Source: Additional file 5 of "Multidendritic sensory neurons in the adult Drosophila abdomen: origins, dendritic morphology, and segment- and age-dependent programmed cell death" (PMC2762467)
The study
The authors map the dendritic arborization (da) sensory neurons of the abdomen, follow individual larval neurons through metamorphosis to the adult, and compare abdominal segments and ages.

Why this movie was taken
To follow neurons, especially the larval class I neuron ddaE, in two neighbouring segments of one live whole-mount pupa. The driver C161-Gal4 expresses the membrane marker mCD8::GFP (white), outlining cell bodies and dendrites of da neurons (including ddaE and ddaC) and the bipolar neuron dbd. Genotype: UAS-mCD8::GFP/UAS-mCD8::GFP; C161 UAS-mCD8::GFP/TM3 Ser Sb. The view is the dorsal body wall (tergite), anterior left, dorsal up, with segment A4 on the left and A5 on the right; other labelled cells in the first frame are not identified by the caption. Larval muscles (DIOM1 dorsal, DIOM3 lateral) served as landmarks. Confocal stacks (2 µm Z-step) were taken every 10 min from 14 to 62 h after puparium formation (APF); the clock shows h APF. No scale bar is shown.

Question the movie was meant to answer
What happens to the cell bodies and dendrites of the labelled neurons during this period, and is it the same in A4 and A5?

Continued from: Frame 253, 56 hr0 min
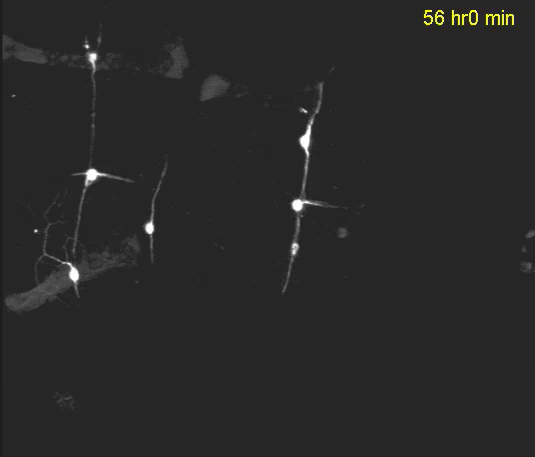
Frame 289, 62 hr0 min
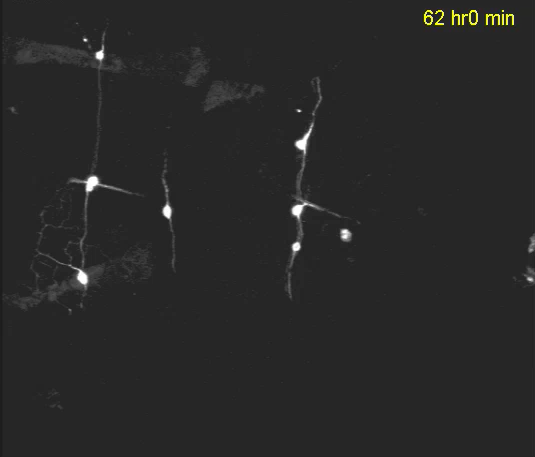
The segments remain divergent at the end: the anterior ddaE, probably A4, fills in its new arbor, while its posterior counterpart, probably A5, regrows none. The anterior neuron's two arms acquire more side twigs, its dorsal branches come close to the anterior spike of the neighbouring dbd, and fine processes spread ventrally. Interstitial branching now contributes as much as tip extension. The posterior counterpart changes from a dim ring at 57 h 30 min to a compact oval with a small dark centre by about 59 h 30 min. It then brightens further to 62 h, far more than the neurons around it. This fits an uncleared corpse or a phagocyte concentrating labelled debris, though a surviving, arborless soma is not fully excluded.

The probable dbd and the dorsalmost neuron persist in both segments. The posterior dbd's process, faint around 58 h, is clearly traceable again by 61 h, so its earlier shortening was partly dimming. The unidentified bipolar neuron bends at 59 h, then straightens and shifts dorsally, probably with tissue movement. A two-lobed body brightens nearby in A5, perhaps a phagocyte holding labelled debris. DIOM3 becomes dim and mottled by 62 h, through remodelling or focus loss.

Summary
Dorsal sensory neurons first dismantle their larval dendrites, then change position, then some rebuild. From 14 to 18 h 40 min, larval arbors bead and fragment while bright somata remain. By 24 h 40 min almost no arbor is left, showing that losing dendrites need not kill the neuron. Ecdysone probably triggers this pruning. Phagocytes, mainly epidermal cells in other work on da neurons [PMC9856751], probably clear the debris, but none are labelled.

From about 22 h the most ventral soma, probably dbd, moves dorsally and by 27 h 30 min lies dorsal to the probable ddaE, matching dbd's known migration along the nerve past ddaE [PMC3275534]. The two keep separating until about 34 to 36 h. The third, dorsalmost soma, perhaps ddaC, also moves dorsally, probably with the epidermis. Sustained growth starts at about 34 to 35 h in the anterior cluster, where dbd extends posteriorly and ddaE anteriorly, and at about 39 h in the posterior one. The anterior ddaE branches, drops some arms, and fills in an arbor by 62 h. The posterior ddaE's neurite breaks up within half an hour after 45 h 30 min and its soma shrinks to a remnant. A bipolar cell that sharpens between clusters after 52 h is unidentified, and may own the strand seen there earlier.

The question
The movie answers partly. Larval dendrites are lost in both segments, and three neurons can be followed in each from about 28 h; some earlier bodies disappeared, so earlier deaths are possible. The later outcome differs: the ventral neuron, probably ddaE, rebuilds a branched arbor in the anterior cluster, probably A4. Its probable A5 counterpart starts regrowth later, then fragments and rounds up between 45 h 40 min and 51 h, ending without an arbor (compare 45 h 30 min, 46 h and 62 h). Death is likely but unproven, because a compact bright body remains. The probable dbd and the dorsalmost neuron persist in both. Identities are inferred from position, movement and other work, and this is one animal.

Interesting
1. The A5 ddaE probably dies after about six hours of regrowth, so its fate is carried out separately from pruning. Confidence is moderate. Hox genes set segment-specific death of some central neurons [PMC3094758]; a live caspase reporter, p35 expression and single-neuron manipulation of abd-A or Abd-B would test death and segmental control here.

2. Its remnant stays beside surviving neurites from about 51 to 62 h and brightens at the end, whereas its neurite debris was mostly gone in under two hours. Corpse clearance may be slow, a phagocyte may hold the label, or the soma may survive without an arbor. Confidence is low. Viability and phagocyte markers, with draper mutants, could distinguish these.

3. Soma separation is probably two movements. In the anterior cluster dbd stops at about 34 h 30 min but the dorsalmost soma, with debris beside it, continues to about 37 h 30 min, so migration along the nerve and towing by epidermis may add together. The difference is measured; the causes are not. Co-imaging epidermis, blocking histoblast expansion, and blocking motility in dbd alone would separate them.

